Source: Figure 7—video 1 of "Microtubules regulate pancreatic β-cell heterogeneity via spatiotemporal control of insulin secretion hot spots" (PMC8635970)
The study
The authors attach intact mouse pancreatic islets to dishes coated with human placental (vascular) extracellular matrix, remove or stabilise microtubules with drugs, raise glucose, and follow single β-cells by live imaging.

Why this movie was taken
It is the control (DMSO vehicle, no microtubule drug) for a comparison with islets treated with nocodazole, which depolymerises microtubules. It shows the edge of one islet from Ins-Apl mice. Red is histone 2B-mApple, expressed from the Ins2 locus, which marks β-cell nuclei. Cyan is Calbryte 520, a loaded dye that is brighter when intracellular calcium is higher; dye uptake varies from cell to cell. Single-plane spinning disk confocal, 50 ms exposures, each frame an average of 10, so about 0.5 s per frame. One panel; the clock (min:s) gives time after 20 mM glucose was added and runs from 01:33 to 02:22. Scale bar 10 µm.

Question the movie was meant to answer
What does calcium do in individual β-cells in this period after glucose is raised, when microtubules are left intact?

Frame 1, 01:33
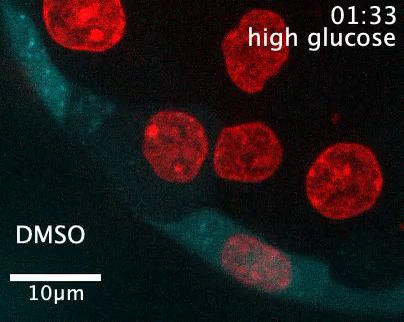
Ninety-three seconds after the switch to 20 mM glucose, these β-cells are probably still turning sugar into an electrical signal. In β-cells generally, glucose enters through GLUT2 and is phosphorylated by glucokinase, and its metabolism raises ATP/ADP, which closes KATP channels. The membrane then depolarises, voltage-gated calcium channels open, and the calcium influx triggers fusion of insulin granules. This usually takes one to a few minutes, and connexin-36 gap junctions can couple neighbours. Microtubules carry granules and also restrain their supply at the membrane; this vehicle control asks how calcium behaves in each cell with that network intact.

At the islet margin, one elongated cell is identifiable as a β-cell by its H2B-mApple nucleus and is well loaded with Calbryte. Its signal is modest and fairly even through cytoplasm and nucleus, with no local hotspot that would mark a calcium surge, so it may be near baseline, though one frame cannot establish that. A second loaded cell along the edge shows no labelled nucleus in this plane, so its identity is open; its bright puncta may be dye trapped in organelles. The β-cells deeper in the islet are nearly dark, which could reflect poor dye uptake as easily as low calcium. Only changes within a cell over time will be informative.

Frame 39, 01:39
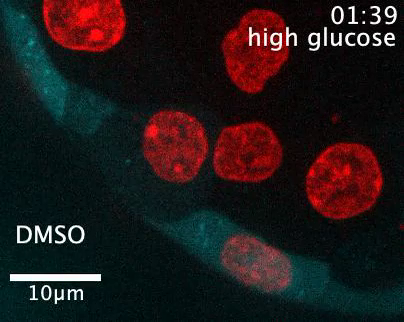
One small cell at the islet edge, wedged against the puncta-bearing cell, fires a brief calcium transient. Its Calbryte signal stays low until about 01:36, rises throughout the cell within about a second, remains high at 01:38, and has largely fallen by 01:39, though still slightly above its starting level. A rise that fast and uniform, stopping at the cell's own border, fits a burst of voltage-gated calcium entry followed by channel closure and removal by pumps and exchangers; release from internal stores could also contribute. A focus shift is unlikely, because the adjoining cell and nearby nuclei do not change with it.

The neighbour in direct contact stays steady, as does the H2B-mApple-positive β-cell farther along the edge, so this event did not visibly spread. Either coupling here is weak or the neighbours were not yet excitable. The firing cell shows no labelled nucleus in this plane, so whether it is a β-cell, and whether glucose triggered it, remains unproven.

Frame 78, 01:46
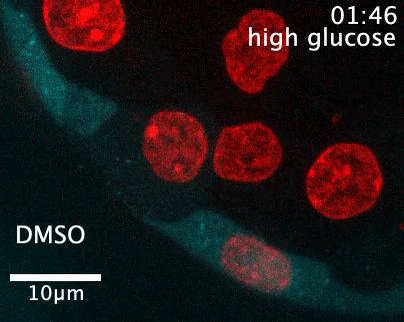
The small edge cell is entering a second calcium rise, so its first transient was not a one-off. It clears the earlier load by about 01:40 and stays low through 01:43. A brief, partial rise at 01:44 falls back by 01:45; then its Calbryte signal climbs steeply and fills the cell by 01:46, roughly nine seconds after the first onset. The partial rise may be a failed burst, or a small release that did not bring the membrane to threshold. In β-cells generally, repeats this close fit fast electrical bursting: calcium entry opens calcium-activated potassium channels, the membrane repolarises, pumps and exchangers remove the calcium, and as the potassium current fades the cell can fire again. Cycles of store release and refilling could also produce this, and two events do not establish a rhythm.

The puncta-bearing cell pressed against it and the H2B-mApple-positive β-cell farther along both stay steady, so again there is no visible spread. Calcium activity therefore still looks private to this one cell, whose identity remains unproven because it shows no labelled nucleus; α- and δ-cells can also fire repeatedly.

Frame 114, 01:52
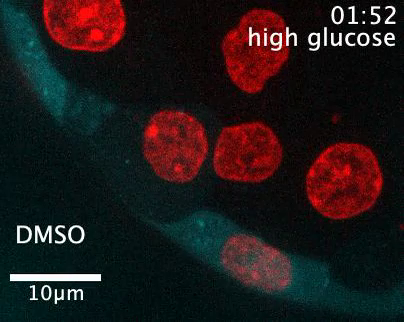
The small edge cell ends its second calcium transient and clears the load. Its Calbryte signal peaks at 01:47, drops sharply within that second, then lingers a little above rest until about 01:49. That shape suggests calcium entry or release stopped abruptly, after which pumps and exchangers removed most of the free calcium. The tail is probably calcium coming back off buffers, including the dye, or leaking from mitochondria and ER.

Both transients therefore lasted only a few seconds and recovered almost fully, so the cell has not entered the sustained plateau typical of a strong first-phase β-cell response. Two onsets about nine seconds apart are too few to call a rhythm, and by 01:52 no third rise has begun.

The adjoining puncta-bearing cell and the H2B-mApple-positive β-cell still hold steady, so this second event also ended without visible spread.

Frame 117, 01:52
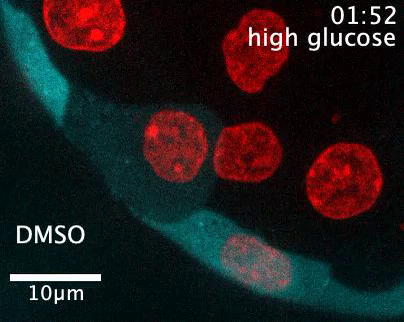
The β-cells at this edge now respond together, about 112 seconds after glucose was raised. Between consecutive frames, roughly half a second apart, Calbryte jumps in the puncta-bearing cell, in the elongated H2B-mApple-positive β-cell, in a β-cell between them that was almost invisible until now, and in a thin strip of cytoplasm beyond the elongated cell. That fits a shared depolarisation opening voltage-gated calcium channels, probably carried through connexin-36 junctions; which cell led cannot be resolved. The rise fills each cell and largely masks the puncta, as bulk cytosolic calcium would, while nuclear sharpness is unchanged, arguing against refocusing. The faint middle cell probably took up little dye, and cells deeper in the islet could be responding unseen for the same reason.

The small edge cell does not join this first pulse, although it lies between two cells that do. It may be uncoupled from the group, or not excitable at this moment, and it may not be a β-cell. Its earlier failure to recruit neighbours therefore does not show weak coupling among the β-cells. The puncta-bearing cell's synchrony makes β-cell identity more likely.

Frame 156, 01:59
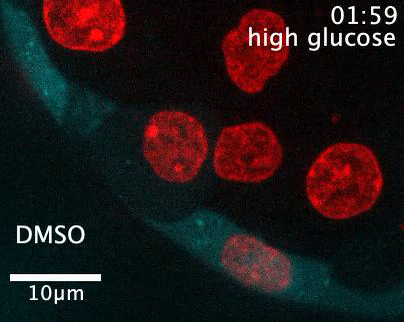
The coupled β-cells turn their shared calcium rise into repeated, growing pulses rather than a sustained plateau. The first lasts only about 0.6 seconds at half height, and Calbryte falls equally sharply in the puncta-bearing cell and in the cytoplasm of the middle and elongated β-cells by 01:53; only signal over their nuclei lingers. All rise together again at 01:56, roughly four seconds after the first pulse and about twice as high, then fall back by 01:58–01:59. This fits brief electrical bursts shared through gap junctions: voltage-gated channels open, potassium currents repolarise the group, and pumps and exchangers clear the calcium. The larger second pulse suggests more calcium entry per burst, perhaps as glucose drives the membrane harder. In β-cells, each pulse would be expected to trigger some granule fusion, but secretion is not reported here. The puncta re-emerge as cytosolic signal drops, consistent with organelle-trapped dye.

The small edge cell starts a third event while the β-cells are low, peaking near 01:55, about nine seconds after its second. It then dips and rises again, higher, during the group's second pulse, and clears by about 01:59. Light from its neighbours cannot explain that, because it stayed dark beside them during the first pulse. It can therefore fire alone but may also be nudged by the group.

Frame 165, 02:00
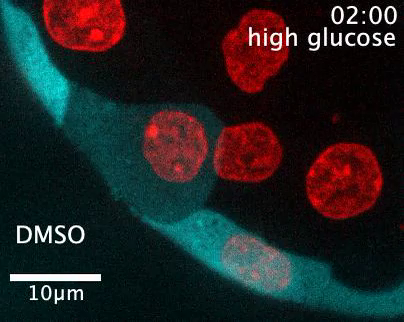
The coupled β-cells fire a third shared calcium pulse, again about four seconds after the last, so their bursting now looks like a rhythm. Calbryte stays low and steady in all three until about 02:00, then jumps between consecutive frames in the puncta-bearing cell, the faint middle β-cell and the elongated β-cell. With no visible calcium creep beforehand, the trigger is probably electrical: potassium current fades, the membrane drifts unseen to threshold, and voltage-gated channels open across the group. Synchrony within half a second fits gap-junction current better than slow diffusion of a messenger between cells.

The middle cell's rise shows its full extent and includes its H2B-mApple-positive nucleus, where calcium probably enters through nuclear pores. The deeper β-cells show no response, but poor dye loading could still hide one. The small edge cell jumps in the same frame, by about as much as in its own earlier transients and far more than neighbouring light could add. Its third event peaked only about three seconds ago, so this may be a response to the group, perhaps by weak or intermittent coupling, or a chance coincidence.

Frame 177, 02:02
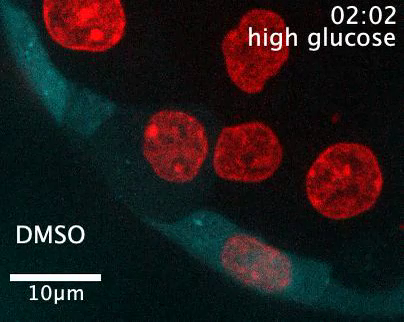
The coupled β-cells end their third shared pulse within about two seconds, so calcium still does not settle into a plateau. Calbryte climbs a little further early in 02:01, then falls in all three cells and is low by 02:02, with trapped-dye puncta visible again. The burst has probably ended across the group, leaving pumps and exchangers to clear the load.

Clearance is uneven. The faint middle β-cell's cytoplasm dims first, perhaps because sparse dye buffers less calcium, while the puncta-bearing cell holds its signal longer. In both the middle and the elongated β-cell, a zone with the size and outline of the nucleus outlasts the cytoplasm: half a second into the fall, the elongated cell's zone keeps about two thirds of its rise, its broad cytoplasm about one third. The zone sits 1.5–2 µm from the H2B-mApple mark in the same direction in both cells, so the two channels are probably out of register and this is the nucleus itself. Nuclear calcium probably lags because it must diffuse out through pores to reach pumps on the plasma membrane and ER, though Calbryte may also behave differently in nucleoplasm.

The small edge cell declines more slowly than the group and remains above rest, standing out beside the dimmed middle cell.

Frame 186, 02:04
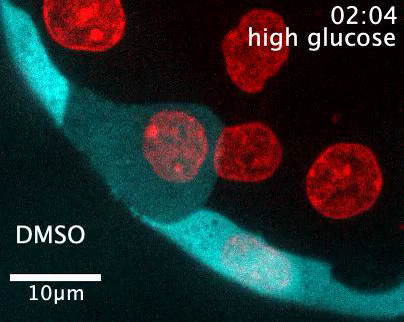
The coupled β-cells fire a fourth shared calcium pulse, now a little over three seconds after the last and larger than before, so bursting continues without settling into a plateau. Calbryte stays low in all three cells into 02:03, edges up together, then jumps by 02:04. The small first step could be early calcium entry as the group nears threshold, or just an averaged exposure that caught the start of the burst. Either way, no cell clearly leads, which fits membrane current shared through gap junctions. The shorter interval and greater height could both reflect stronger glucose-driven depolarisation.

Calcium fills cytoplasm and nucleus in the elongated β-cell, leaving small dark spots that are probably dye-excluding organelles. The thin strip of cytoplasm beyond it brightens too, so it is either part of that cell or another coupled cell.

The small edge cell, still raised since the third pulse, brightens only slightly this time. If it is influenced by the group, that influence varies from pulse to pulse. Cells deeper in the islet remain uninformative.

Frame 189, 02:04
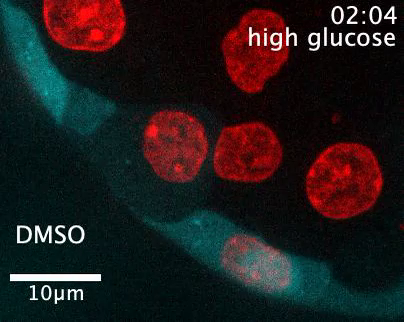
The coupled β-cells cut their fourth shared calcium pulse short. Calbryte falls in the puncta-bearing cell, the faint middle cell and the elongated cell within about half a second of its high level, making this pulse roughly half as long as the third. A drop this abrupt and shared suggests that the burst ended electrically across the group, closing voltage-gated channels while pumps, exchangers and buffers quickly lowered free calcium.

Recovery is uneven again. The middle cell's cytoplasm is already nearly dark, while the puncta-bearing cell is only partway down. The nuclear zones of the middle and elongated β-cells again keep more signal than their cytoplasm, repeating the nuclear lag. The strip beyond dims too but is now set off by a faint edge, so it may be a separate coupled cell.

The small edge cell does not fall with them. It holds the modestly raised level it has kept since about 02:00, which could mean continued slow entry or slow clearance in that cell.

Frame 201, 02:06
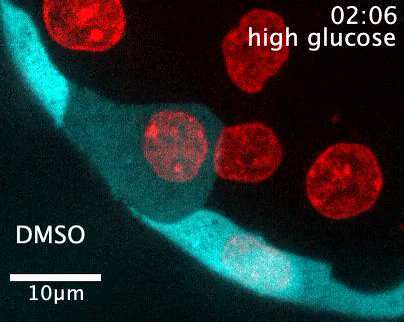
The coupled β-cells fire a fifth shared calcium pulse only about two seconds after the fourth, so their interval is shortening. Calbryte finishes falling in all three by 02:05, stays low for under a second, then climbs in two quick steps to a strong signal by 02:06. The fourth pulse was brief, so it may have recruited less calcium-activated potassium current, letting the group reach threshold sooner. Because this pulse is also higher than the last, stronger glucose-driven depolarisation is at least as likely.

In the elongated β-cell, the cytoplasm away from the nucleus reaches a larger share of its rise in the first step, and the nucleus catches up about half a second later; the middle cell shows a smaller lag the same way. With nuclei also slow to clear, this supports calcium entering at the plasma membrane and crossing nuclear pores. The strip beyond rises in step but stays dimmer, with a visible border, so it is probably another coupled cell.

The small edge cell, already raised, brightens further at the height of this pulse, more than neighbouring light could add. Its activity is again partly in step with the group.

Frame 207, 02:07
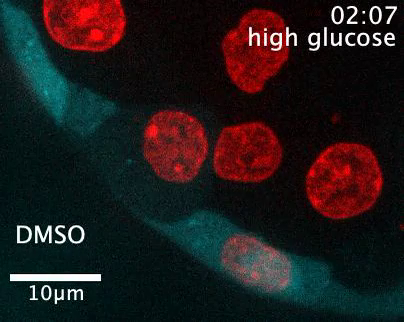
The coupled β-cells end their fifth shared calcium pulse after little more than a second, so even the shortened interval before it did not tip them into a plateau. Calbryte first slips in the cytoplasm of all three cells early in 02:07, then falls steeply within about half a second. That sequence could mean the burst was already weakening before voltage-gated channels closed across the group, leaving pumps and exchangers to clear the load.

The faint middle cell again dims earliest, and trapped-dye puncta reappear in the puncta-bearing cell. In the elongated β-cell, the nuclear zone barely slips at first and keeps a faint signal at the end, when the cytoplasm is nearly clear. This repeated lag fits slow exit through nuclear pores. The strip beyond falls in step, supporting coupling.

The small edge cell drops part of the way with the group but does not return to rest. It stays modestly raised and so stands out beside the dark middle cell; no separate new event is visible.

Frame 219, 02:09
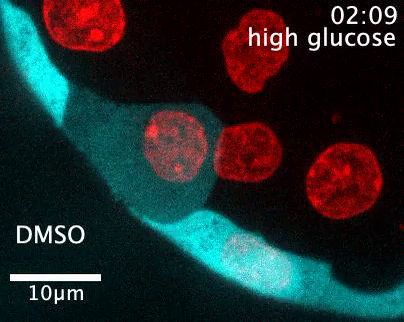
The coupled β-cells fire a sixth shared calcium pulse about three seconds after the fifth, so their bursting persists with variable spacing and still nearly clears between pulses. Calbryte reaches a low through 02:08, rises modestly in all three cells early in 02:09, then jumps within about half a second. This again fits voltage-gated channels opening across an electrically joined group once potassium current has faded; the small first step may be an exposure that straddled the burst's onset. This pulse is the highest so far.

In the elongated β-cell, residual nuclear signal drains during the low phase. At the first step the cytoplasm is only slightly ahead of the nucleus, and both fill by the next frame, so the nuclear lag is small on this rise. The strip beyond joins but stays dimmer behind its border, as a coupled neighbour would.

The small edge cell keeps the raised level it has held since about 02:00 and adds little during this pulse, so it neither follows the group closely nor returns to rest.

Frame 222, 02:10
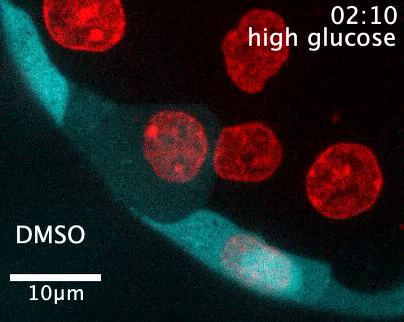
The coupled β-cells end their sixth shared calcium pulse after about a second, so the group still cannot hold a plateau. Calbryte is high for a single exposure in 02:09, then falls in all three cells within about half a second. An abrupt shared drop fits the burst being switched off electrically, probably by potassium current, after which pumps and buffers lower free calcium. The strip beyond falls with them, as a coupled neighbour would. The middle cell is again much dimmer while the puncta-bearing cell is only partway down.

In the elongated β-cell, the nucleus keeps about three quarters of its rise when the broad cytoplasm keeps less than half. The bright zone seems to cut across the H2B-mApple mark, but it has the outline of a whole nucleus displaced by about 2 µm, as expected if the channels are out of register. The cytoplasm at the far end clears much like the rest. The lag therefore belongs to the nucleus and not to one end of the cell.

The small edge cell also loses signal now, more slowly than the group, ending its long modest elevation over the next second.

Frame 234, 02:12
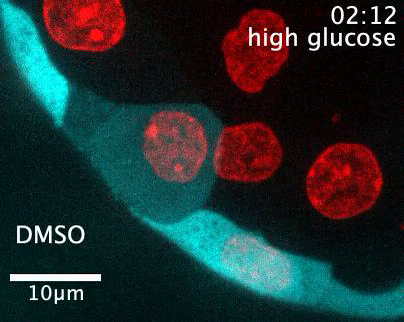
The coupled β-cells fire a seventh shared calcium pulse between two and three seconds after the sixth, so the group keeps cycling between bursts and near-complete recovery. Calbryte finishes falling late in 02:10, stays low through 02:11, then jumps in all three cells and the strip beyond within about half a second. With no small first step this time, the earlier ones were probably exposures straddling onset, and the trigger again looks electrical.

In the elongated β-cell, the broad cytoplasm is brightest at onset while the nuclear zone has made only about two thirds of its eventual rise; the middle cell's nucleus lags its cytoplasm in the same way. A nucleus that is late to fill and late to empty in two cells fits calcium entering and leaving by the cytoplasm, with pores slowing exchange.

The middle cell's signal appears to touch the rim of a deeper β-cell's nucleus, whose interior stays unchanged. The channel offset would place that rim over the middle cell's edge, so this is not recruitment. The small edge cell has returned close to rest and begins a modest rise with the group.

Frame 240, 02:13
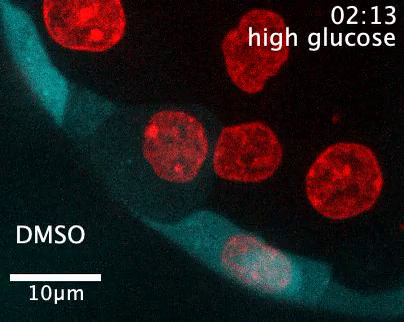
The coupled β-cells end their seventh shared calcium pulse after about a second, again without reaching a plateau. Calbryte holds high within 02:12, then falls steeply by 02:13 in all three cells and the strip beyond, as expected if voltage-gated channels close across the group and pumps and buffers lower free calcium. The tint on the deeper β-cell's nuclear rim fades with the middle cell, as the middle cell's own edge would.

During the hold, the elongated β-cell's cytoplasm stays level while its nuclear zone keeps brightening. On the fall, that zone keeps about half of its rise when the broad cytoplasm keeps about one seventh. The middle cell's nucleus repeats this more weakly. A compartment that fills and empties behind level or falling cytoplasm fits slow exchange through nuclear pores, and the channel offset explains why the boundary seems to cross the H2B-mApple mark.

The small edge cell's modest rise during the hold falls away with the group by 02:13, so here it is in step with them.

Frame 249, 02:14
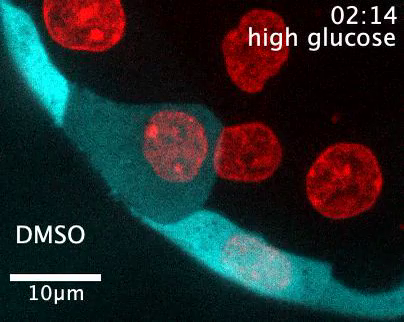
The coupled β-cells fire an eighth shared calcium pulse, between two and three seconds after the seventh, so the group now bursts about every two to three seconds instead of the earlier four. Calbryte finishes falling during 02:13, stays low into 02:14, then jumps in the puncta-bearing cell, the faint middle cell, the elongated cell and the strip beyond between consecutive frames. Pumps and exchangers still clear most of each load before the next burst, though the low level has crept up slightly, most clearly in the puncta-bearing cell and the elongated cell's nucleus. The shorter gaps could reflect stronger glucose-driven depolarisation as KATP channels close further, or less potassium current after brief pulses.

In the elongated β-cell, most of the leftover nuclear signal drains before the new burst, so it was slow recovery and not a separate lasting rise. The broad cytoplasm is again ahead at onset, with the nucleus behind, so that delay is reproducible.

The small edge cell jumps in the same frame, by as much as in its own solitary transients and well beyond any light from its neighbours. It is therefore not simply independent of the group, although it responds to some pulses and not others.

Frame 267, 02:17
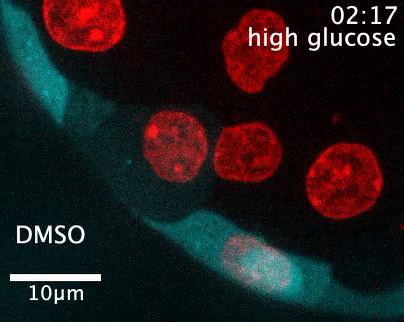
The coupled β-cells hold their eighth calcium pulse for nearly three seconds, longer than the recent one-second pulses, and re-fire before clearing the load. Calbryte climbs further into 02:15, dips in all three cells early in 02:16, recovers within about half a second, then falls steeply by 02:17. The shared dip and rebound suggest two bursts partly fused: potassium current briefly cut calcium entry, but the group probably stayed near threshold and voltage-gated channels reopened. Stronger glucose-driven depolarisation could explain this, but the final fall shows no lasting plateau.

In the elongated β-cell, the nucleus fills late, dips less than the broad cytoplasm, and is brightest at 02:17, keeping about half of its rise when the cytoplasm keeps a fifth. Slow pore exchange would smooth closely spaced bursts in this way, although the nuclear signal is near the display's ceiling at its peak.

The small edge cell behaves differently within the same pulse: after jumping at the start it declines gradually while the group stays high, with at most a small rebound, and is near rest by 02:17. It may be able to join a burst but not sustain its own calcium entry.

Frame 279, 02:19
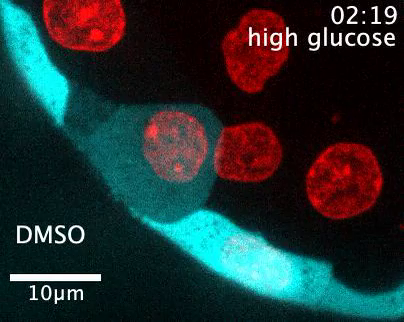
The coupled β-cells largely clear their long eighth pulse and fire a ninth together, so even that partly fused burst did not lead to a plateau. Calbryte finishes its steep fall by early 02:18, settles for about a second at a level clearly above rest, then rises modestly and jumps in the puncta-bearing, middle and elongated cells and the strip beyond by 02:19. The roughly five-second gap between onsets mostly reflects the longer eighth burst; the quiet phase itself stayed short, so the potassium current probably still fades quickly and lets voltage-gated channels reopen across the group.

In the elongated β-cell, cytoplasm and nucleus are both near the display's ceiling at 02:19, so a nuclear delay can no longer be judged on this rise.

The small edge cell stays low and is now darker than the risen middle cell, so it does not join this pulse at onset. That also shows how little light it receives from its bright neighbours, so its rises during several earlier pulses must be its own calcium.

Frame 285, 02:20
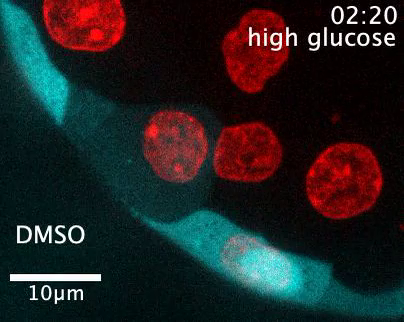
The coupled β-cells end their ninth shared calcium pulse after a second or two, still without a plateau. Calbryte holds, climbs a little further by early 02:20, then loses a third to two thirds of its height within about half a second in the puncta-bearing, middle and elongated cells and the strip beyond. That again suggests a burst switched off electrically across the group, with pumps and buffers then lowering free calcium.

In the elongated β-cell, the nuclear zone stays bright on the fall while the broad cytoplasm dims, with a fairly sharp boundary between them. The boundary appears to cross the H2B-mApple mark only because the channels are offset, and the middle cell's nucleus lags its cytoplasm too, so slow pore exit remains the simplest reading.

The small edge cell, darker than the middle cell at 02:19, brightens about half a second after the group, by early 02:20, then mostly falls back with its neighbours. Spillover cannot explain that, because their light was as strong in the frame before. A delayed response to the group is possible, for example through a weak junction; so is a brief independent event.

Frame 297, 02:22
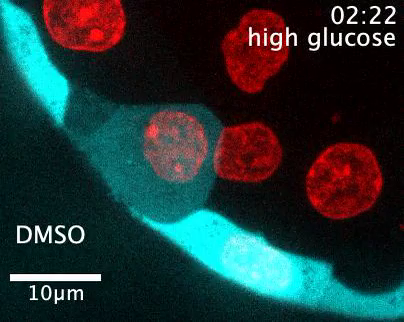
The coupled β-cells mostly clear their ninth pulse and fire a tenth together about three seconds after the previous onset, so the recording ends with the group still bursting, without a sustained plateau. Calbryte reaches its low point only briefly at 02:21, still well above rest, then rises in two steps by 02:22 in the puncta-bearing, middle and elongated cells and the strip beyond. Voltage-gated channels probably reopened across the group as potassium current faded, before pumps had finished with the previous load.

In the elongated β-cell, the nucleus still holds more leftover calcium signal than the cytoplasm when the new burst begins, consistent with its slower clearance. At the peak both are near the display's ceiling.

The small edge cell's rise has faded and it does not join this pulse by the last frame, leaving it darker than the middle cell. It has fired alone, with the group and not at all while the group fired, so it is at most loosely linked to them.

With microtubules intact, these β-cells therefore go from quiet to synchronous, repeated calcium pulses roughly two to five seconds apart, which grow more than fourfold in the elongated cell. Secretion and the drug comparison lie outside this movie.

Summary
In β-cells generally, glucose metabolism closes KATP channels, the membrane depolarises, and calcium enters through voltage-gated channels. Gap junctions can share that depolarisation between neighbours. Here, three loaded cells at the islet edge stayed near baseline from 01:33 until 01:52, then jumped together within about half a second. Two carry H2B-mApple nuclei; the puncta-bearing third is probably a β-cell because it follows them. An adjoining strip, probably another coupled cell, also joined.

The group fired ten shared calcium pulses by 02:22, at first about four seconds apart, then mostly two to three. Pulse height grew more than fourfold in the elongated cell, and the eighth pulse (02:14–02:17) dipped and rebounded as if two bursts had partly fused. Calbryte fell most of the way back between pulses, but the low level crept up after the later ones; there was no lasting plateau. Electrical bursting ended by potassium current, followed by pumping, is the likely mechanism, though voltage was not measured; in pancreas slices, membrane bursts and calcium oscillations do share the same frequency (PMC3855743). A small cell without a visible labelled nucleus fired alone near 01:36, 01:45 and 01:54, missed the group's first pulse, then rose with several later pulses but not all.

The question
With microtubules intact, the β-cells that can be read go from quiet to synchronous, repeated and growing calcium pulses about 112 seconds after glucose was raised. Calcium is low at 01:33 and 01:59, high across the group at 02:06 and 02:22, and falling at 02:13; the consecutive frames at 01:52 show the shared onset. The movie answers the question clearly for these few edge cells, but only partly for the islet: deeper β-cells stay dark, possibly from poor dye loading, and only 49 seconds of one field are seen. It does not report secretion, and alone it cannot show what microtubules contribute. In the companion nocodazole movie, also a single field, two H2B-mApple-positive cells likewise go from quiet to shared pulses, from about 01:41 and roughly three to six seconds apart.

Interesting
1. The small edge cell fires alone before the group, then joins some of its pulses. It could be an α- or δ-cell, or a weakly coupled β-cell; mouse δ-cells can be driven by β-cells through gap junctions (PMC5767697). That its rises are its own calcium is fairly certain, because it stays dark beside bright neighbours at 02:19; its identity and any link to the group are unknown. Staining for glucagon, somatostatin, insulin and connexin-36 after imaging, and blocking gap junctions during it, would test this.

2. Nuclei fill and clear later than cytoplasm in both labelled β-cells. The slow zone has a nuclear outline, displaced 1.5–2 µm from the H2B-mApple mark in both cells, probably because the channels are out of register. Slow exchange through nuclear pores is likely; different dye behaviour in nucleoplasm is less so but possible. A nucleus-targeted calcium sensor imaged faster, with channels aligned on beads, would test this.

3. The pulse intervals shorten, the pulses grow, and two bursts partly fuse. The group may be approaching sustained activity as KATP channels close further. Confidence is low, because there are few intervals and the movie ends early. Longer recordings with voltage imaging, graded diazoxide, and blockers of calcium-activated potassium channels would test this.

